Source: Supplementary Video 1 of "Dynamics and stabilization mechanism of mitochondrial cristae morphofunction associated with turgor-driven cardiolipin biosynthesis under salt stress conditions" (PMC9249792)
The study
The authors use intact, hydroponically grown tomato plants (Micro-Tom, wild type) and raise the concentration of the root solution to give a moderate salt stress. In single stalk cells of type II trichomes (leaf hairs) they measure water status, metabolites, cell volume, vesicle movement and, by electron microscopy, mitochondrial structure over 12 h.

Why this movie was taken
Before a pressure-probe tip was put into a stalk cell, vesicles in focus were videotaped for more than 5 s, so that some could be picked at random later and their rate of movement used as the cytoplasmic streaming velocity. The cell filmed is the lowest stalk cell of a trichome on the upper surface of the sixth leaf, still attached to the plant, seen under a digital light microscope. No fluorescent marker is described. Single panel; scale bar 50 µm. A white arrow is added in some frames; its meaning is not stated. Whether this cell is control or salt-stressed, and the frame interval, are not stated.

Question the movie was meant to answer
Do vesicles in the stalk cell move, and if so along what paths, in which direction and how fast?

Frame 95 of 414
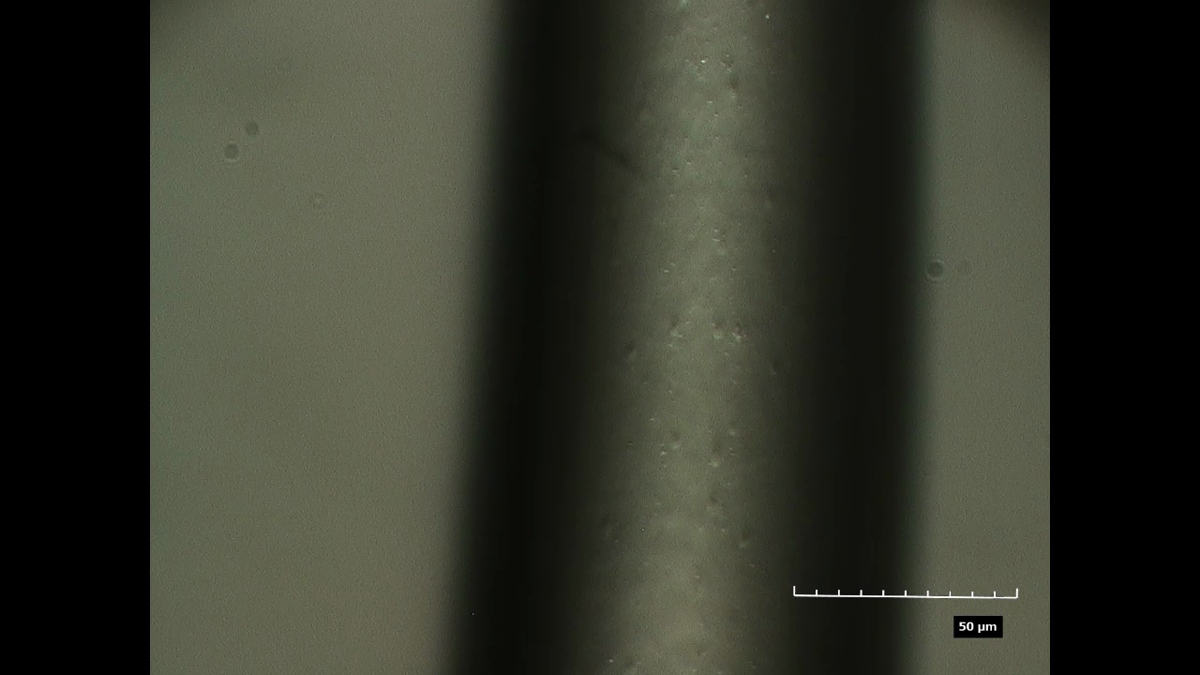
This is the basal stalk cell of a tomato type II trichome, a single giant cell roughly 95 µm across by the scale bar. In plant hair cells like this, a large central vacuole fills most of the volume and turgor holds the wall taut, leaving the cytoplasm as a thin layer beneath the wall plus strands crossing the vacuole. Diffusion is slow over such distances, so these cells generally stir themselves: myosin XI motors burn ATP to haul organelles along actin bundles, dragging the cytosol with them. Vesicle speed therefore reports on motors, tracks, energy supply and cytoplasmic viscosity together, all of which salt stress could alter through water loss or mitochondrial change.

The cell appears intact and probably turgid, its sides straight and unbuckled; the dark flanks are probably refraction by the cylindrical cell, so only the central strip can be read. There, many refractile particles about 1–2 µm wide are scattered along the cell's length, some in loose lengthwise files and a few clustered, as expected for organelles in the thin cytoplasm near the wall. Without a label, "vesicles" could include lipid bodies, mitochondria or small plastids. One frame cannot show whether they are moving, or whether the files mark actin tracks.

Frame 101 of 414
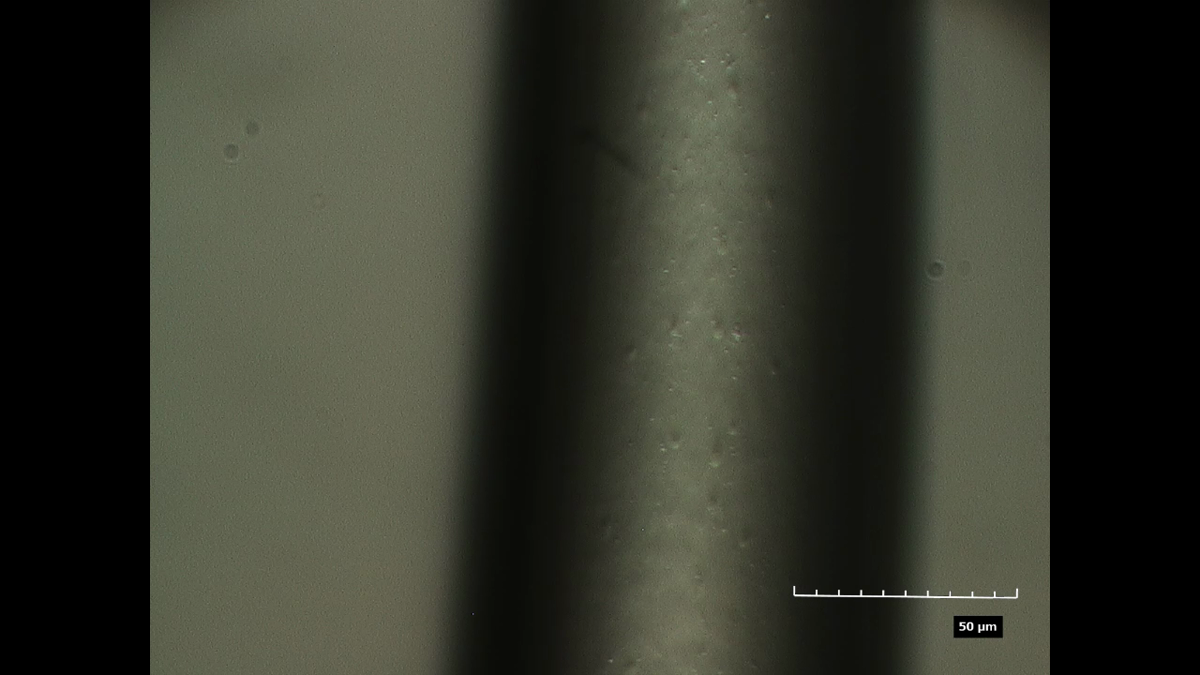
The cell is already streaming. Over these six frames about fifteen small vesicles creep along the cell's long axis, all in one direction, by roughly 1 µm each. One of the clearest is a bright vesicle in the lower lengthwise file, which advances a little over 1 µm toward a larger, softer-edged body, with smaller vesicles following it. Movement this small is easy to miss in a pair of frames, but its shared direction is unlike jiggling or a focus flicker.

The larger bodies behave differently: most, including the softer-edged one and the middle of the mid-cell cluster, do not shift measurably. Small cargo is therefore moving past fixed neighbours, as expected if myosin XI hauls vesicles along actin while other bodies are anchored, off-track or part of the wall. The cell outline stays put too, so tissue drift does not explain the motion. The frame interval is not stated, so speed in seconds stays open.

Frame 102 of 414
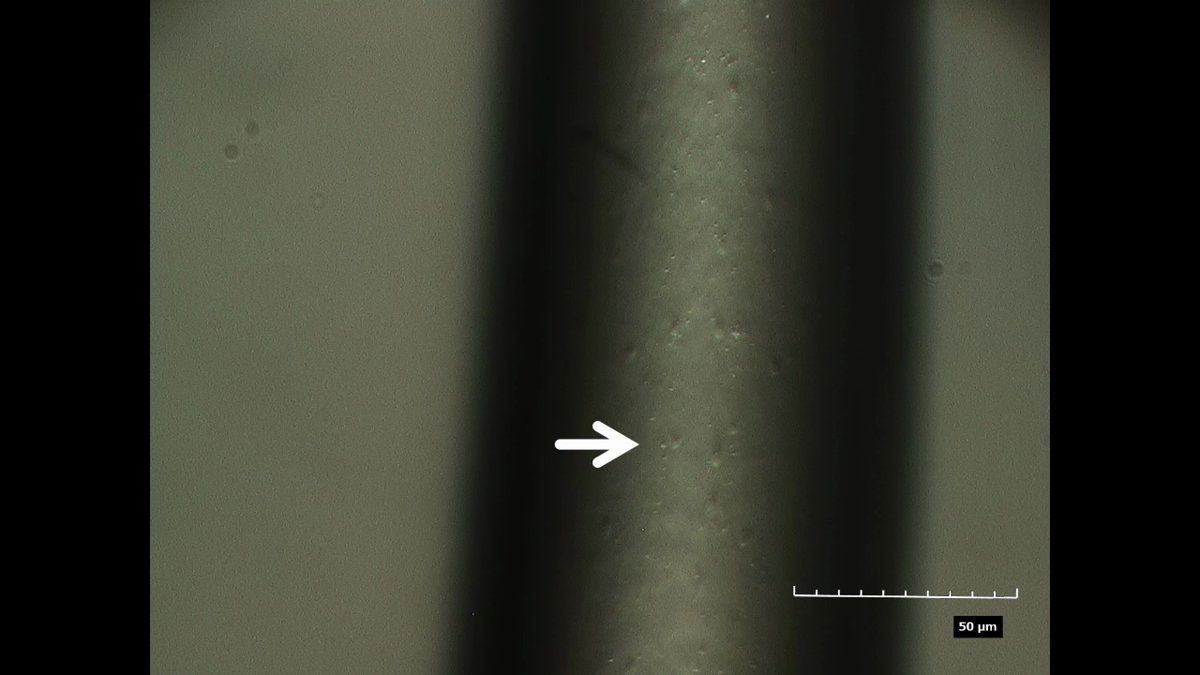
Even this single step carries the cell's small vesicles forward. The bright vesicle in the lower file advances by about 0.7 µm, an exaggerated jump because the recorded image refreshes only every few frames, and it now lies level with the larger, softer-edged body. The body itself does not move. Two fainter vesicles follow in the same file, about 2–3 µm apart.

The arrow added here points at that bright vesicle, presumably marking it to follow, though its meaning is not stated. A tiny immobile speck lies almost on the vesicle's path at the same level, so the two are easily confused in a still frame.

The arrangement gives a useful test. If the vesicle rides myosin XI along an actin bundle, it should pass the softer-edged body and leave it behind, with its followers taking the same route. If the whole cytoplasmic layer were sliding, the body should move too, unless it is anchored or belongs to the wall.

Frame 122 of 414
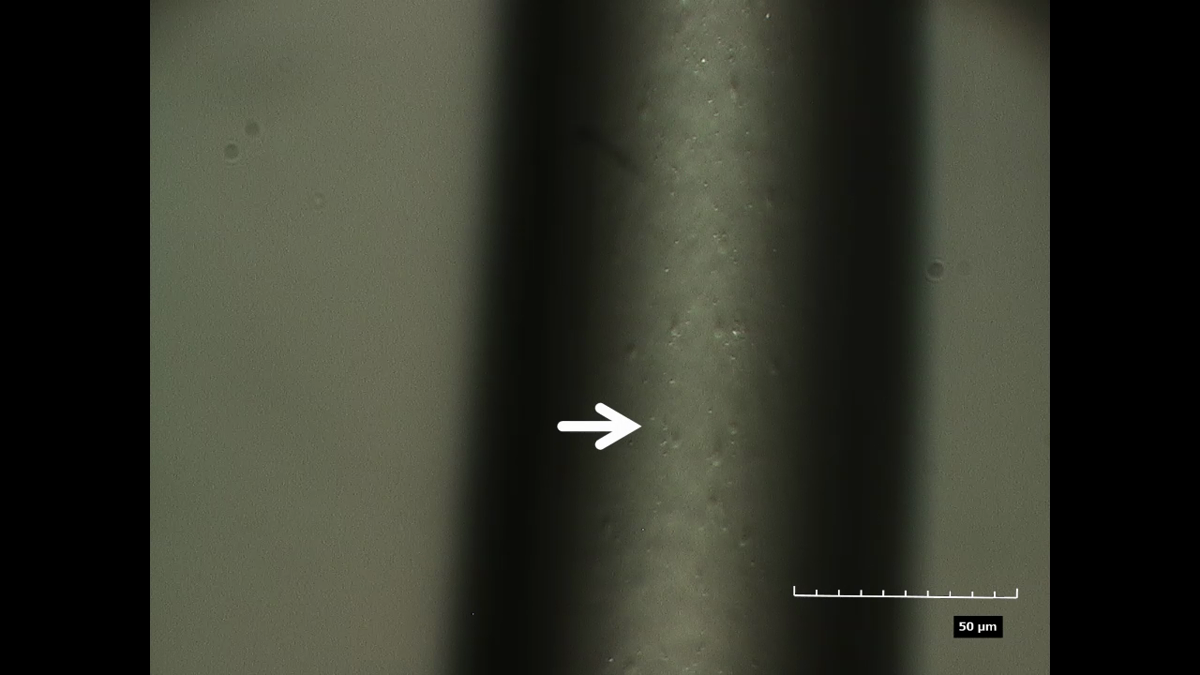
The marked vesicle passes the larger, softer-edged body and leaves it behind. It travels nearly 4 µm along the cell's long axis toward the mid-cell cluster, at about 0.2 µm per frame, while the body beside it does not move. It shows no initial pause: the arrow waits for several frames before setting off, but the vesicle keeps going throughout. Its fainter followers take the same lengthwise path.

It is not alone. Around eighteen small vesicles move during this stretch, in several separate lengthwise lanes across the readable strip, and all go the same way. Shared lanes, a shared direction and sustained runs fit myosin XI walking on actin bundles whose filaments mostly point the same way, and do not fit Brownian jiggling. Cytosol dragged along each lane could carry some of them passively.

If the movie runs near 30 frames per second, the pace is about 6 µm/s, but the interval is not stated.

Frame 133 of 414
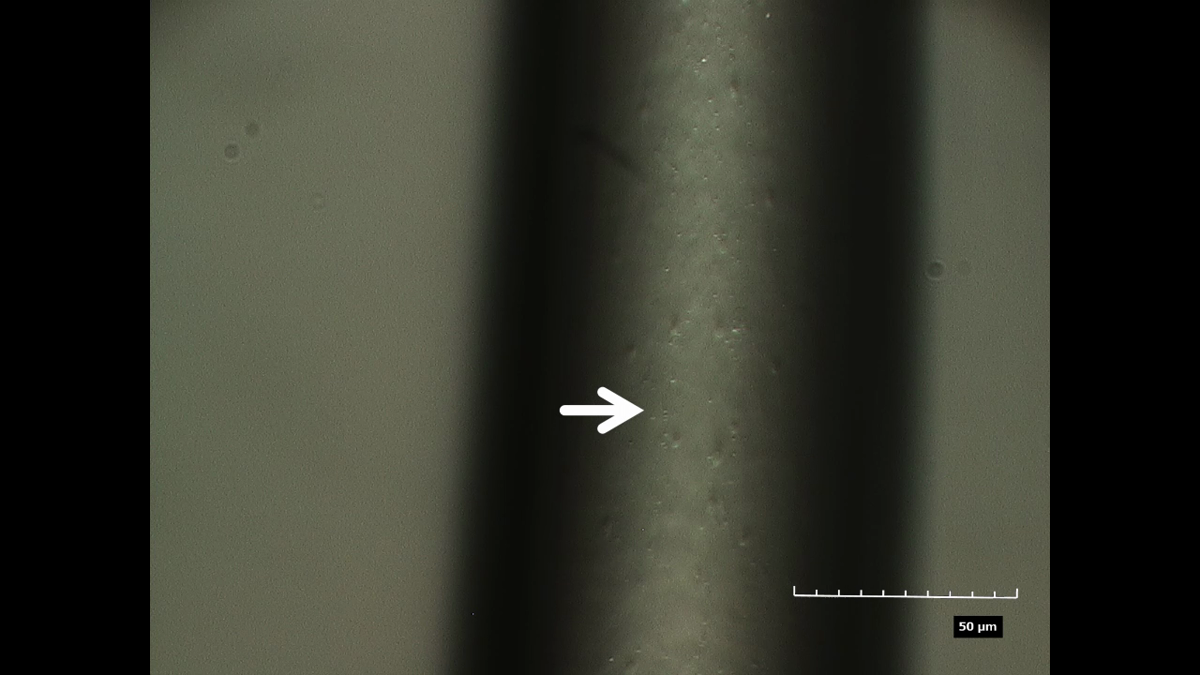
The marked vesicle speeds up to roughly 0.3 µm per frame and covers about 4 µm more toward the mid-cell cluster. What had looked like one bright spot now resolves into a close file of vesicles along the cell's axis, spaced about 1 µm apart, with the leader drawing ahead of its companions. The arrow stays close to this leader, its tip within about half a micrometre.

Vesicles sharing one narrow path but moving at different speeds argue against a rigid slide of the cytoplasm. They fit cargo on a common actin bundle with different numbers of engaged myosins, or cargo lying at different distances from a moving cytosolic current. Movement in the other lanes continues in the same direction.

The softer-edged body stays fixed. One member of the cluster has crept about 1 µm since the start, which is small but goes the same way as the vesicles.

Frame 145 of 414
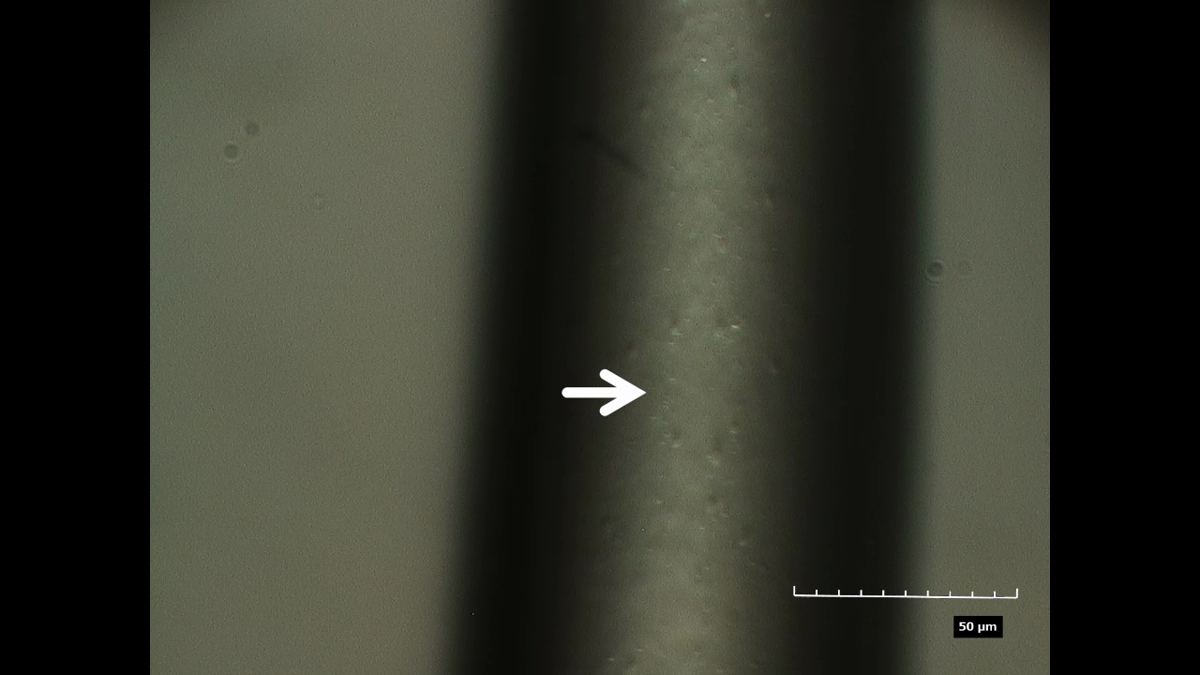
The marked vesicle keeps leading its file along the cell's axis, advancing about 3–3.5 µm at close to 0.3 µm per frame, for a total of some 11 µm since the arrow appeared. It and two close companions are distinct through most of this stretch and blur only at the end. The companions run at nearer 0.2 µm per frame, so the file is stretching out.

A small speck about 3 µm ahead holds its place, as do the larger softer-edged bodies. In other lanes small vesicles also pass fixed bodies, all travelling the same way, so streaming here is selective without being rare: many small vesicles move while particular bodies do not.

One body in the mid-cell cluster is an intermediate case, edging slowly in the direction of travel. It may be a larger organelle pulled by few motors or nudged by the passing stream, rather than truly anchored.

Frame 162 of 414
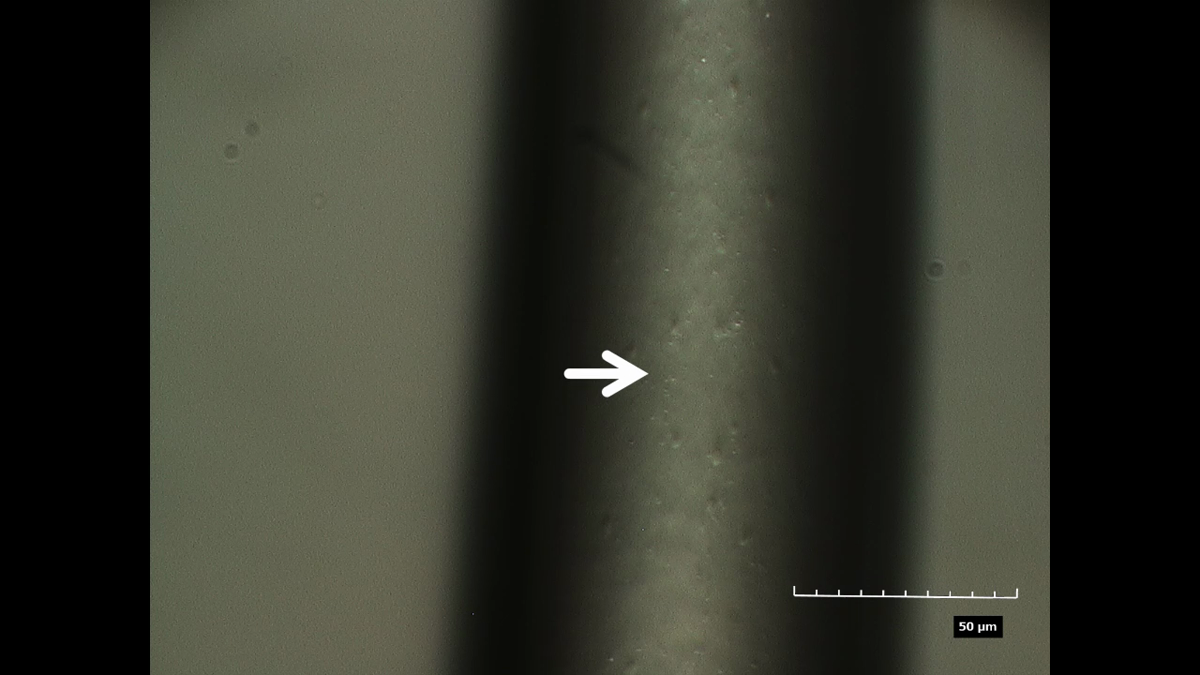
The marked vesicle advances another 4.5 µm or so, passing a speck that stays where it was, and slows slightly to about 0.26 µm per frame. Behind it, at least four more vesicles now stand out in the same lengthwise file, roughly 1–3 µm apart, and each can be followed travelling the same way. This is probably a shared track: an actin bundle, or a strand of cytoplasm built around one, used by many cargoes in succession.

Other lanes carry traffic in the same direction. Work on type II trichomes found cortical actin in the basal cell of younger hairs to be mostly transverse or oblique, and spiral later (PMC6812842). The lengthwise lanes here therefore imply lengthwise bundles that those images did not emphasise, or a difference of age.

Within the mid-cell cluster, one body creeps a further micrometre or so the same way while its neighbours stay fixed.

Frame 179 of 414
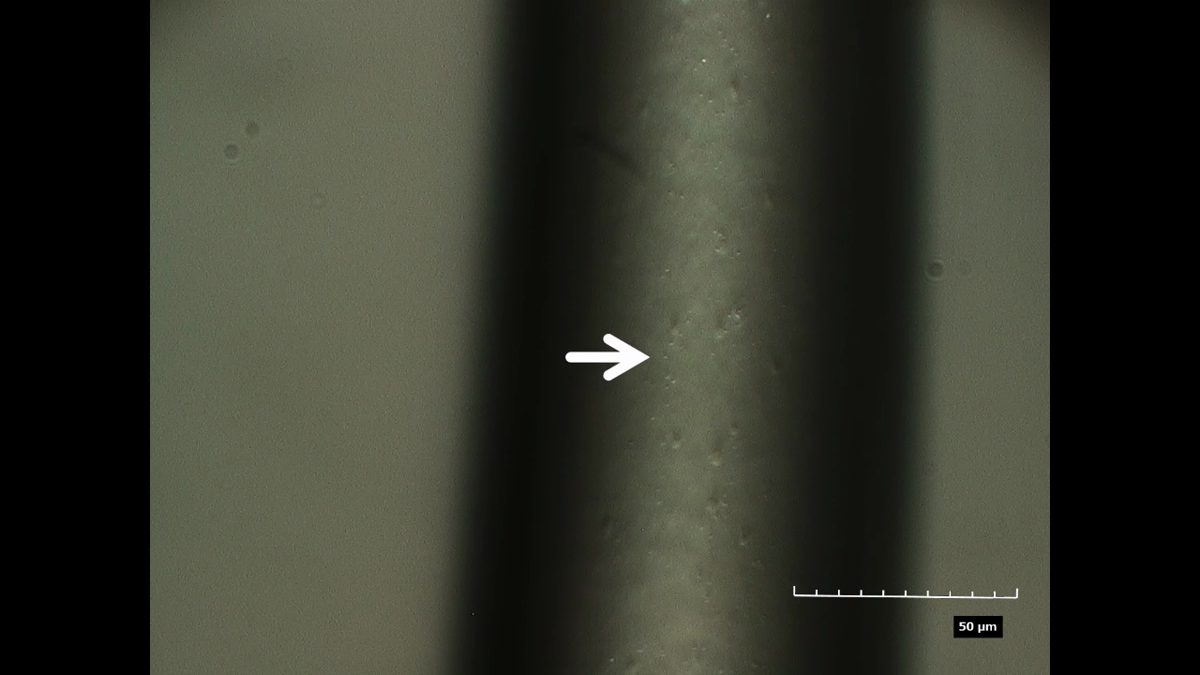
The marked vesicle travels another 4 µm or so along its lane at about 0.25 µm per frame, so there is little further slowing. The arrow advances slightly less, and its apparent drop in pace is not the vesicle's. The vesicle is crisp for most of this stretch.

Its nearest followers slow down beside a speck it has already passed, moving at roughly half its pace, and the gap to them widens to about 4 µm. Local hindrance could do this, for example drag from a bulky neighbour or a junction between actin bundles, because one vesicle runs on while others behind it lag. Differences in the number of engaged myosins would look the same.

The creeping body in the mid-cell cluster shifts by another micrometre or more in the common direction. The larger bodies beside it are still, so its movement is not focus change or tissue drift.

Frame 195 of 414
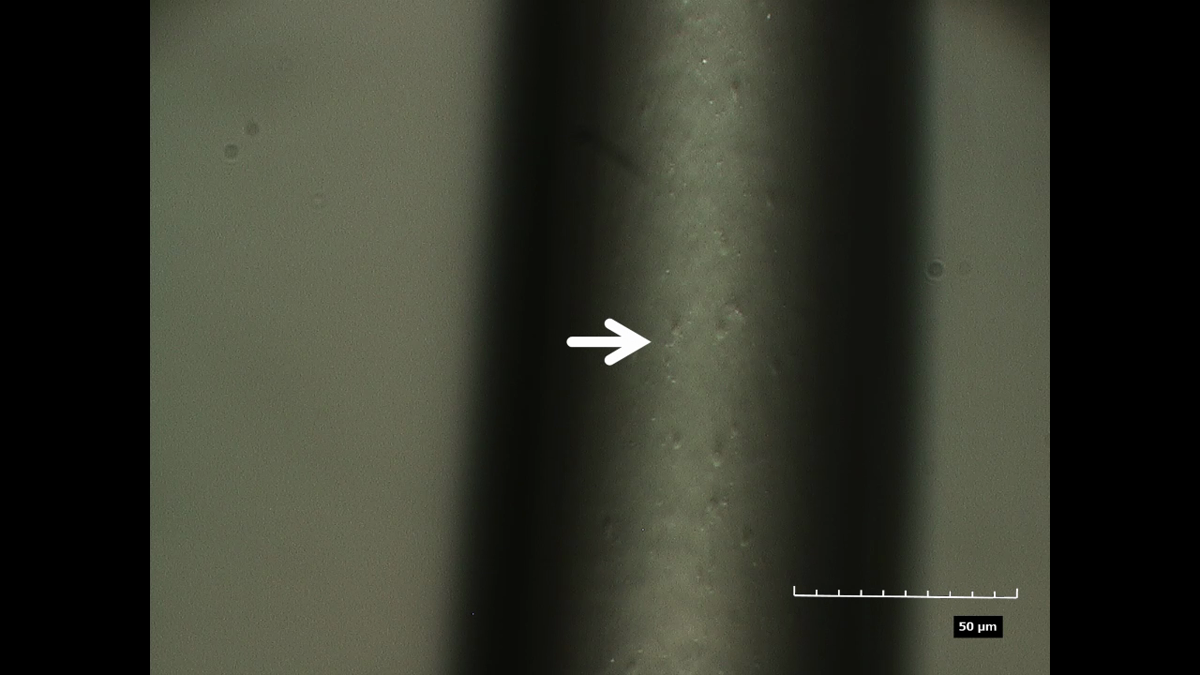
The marked vesicle slows to about 0.18 µm per frame, advancing nearly 3 µm, and draws level with a small immobile speck just short of the larger dark-edged body beside the mid-cell cluster. Slowing where fixed bodies crowd its path fits local drag or a harder stretch of track, though losing an engaged motor would do the same. Its followers continue behind it and the nearest are now about 4 µm away.

The dark-edged body does not move and offers a natural obstacle. If it lies across the vesicle's track, the vesicle should stop or turn aside there; if the actin bundle runs alongside, it should get past.

The creeping body in the mid-cell cluster moves another micrometre in the same direction, bringing its shift since the start to about 5 µm. The rest of the cluster stays where it was, so the cluster is a mixture of mobile and fixed bodies.

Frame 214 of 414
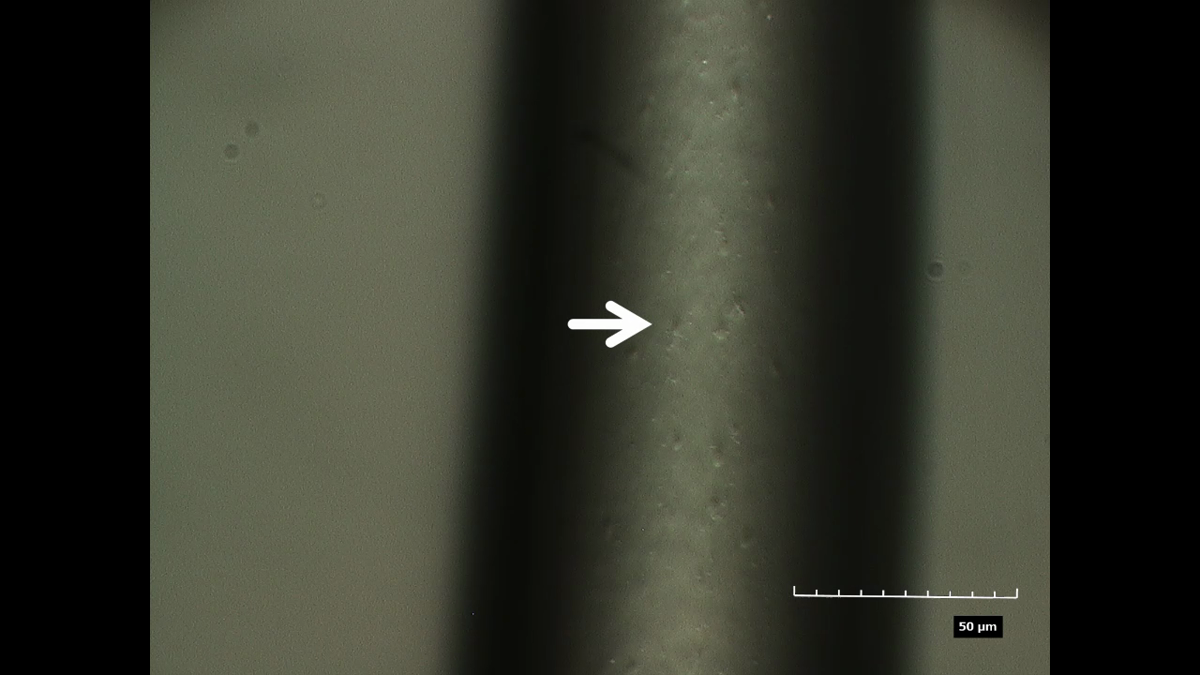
The marked vesicle moves past the immobile speck and comes level with the dark-edged body, having covered about 3.5 µm at an average of 0.18 µm per frame. The image blurs midway, but the vesicle is clear before and after, and its overall pace leaves no room for a long stop. It runs about 2 µm to one side of the body, so its track probably passes alongside rather than through it.

Several followers emerge from the blur on the same path, strung out over the next few micrometres, so the lane stays open to traffic. Vesicles elsewhere keep moving the same way.

The creeping cluster body now slows almost to rest, about 6 µm from where it began. A slow, continuous slide of this kind fits a larger organelle under weak pull, from few motors or from surrounding flow, rather than a fast run on one bundle.

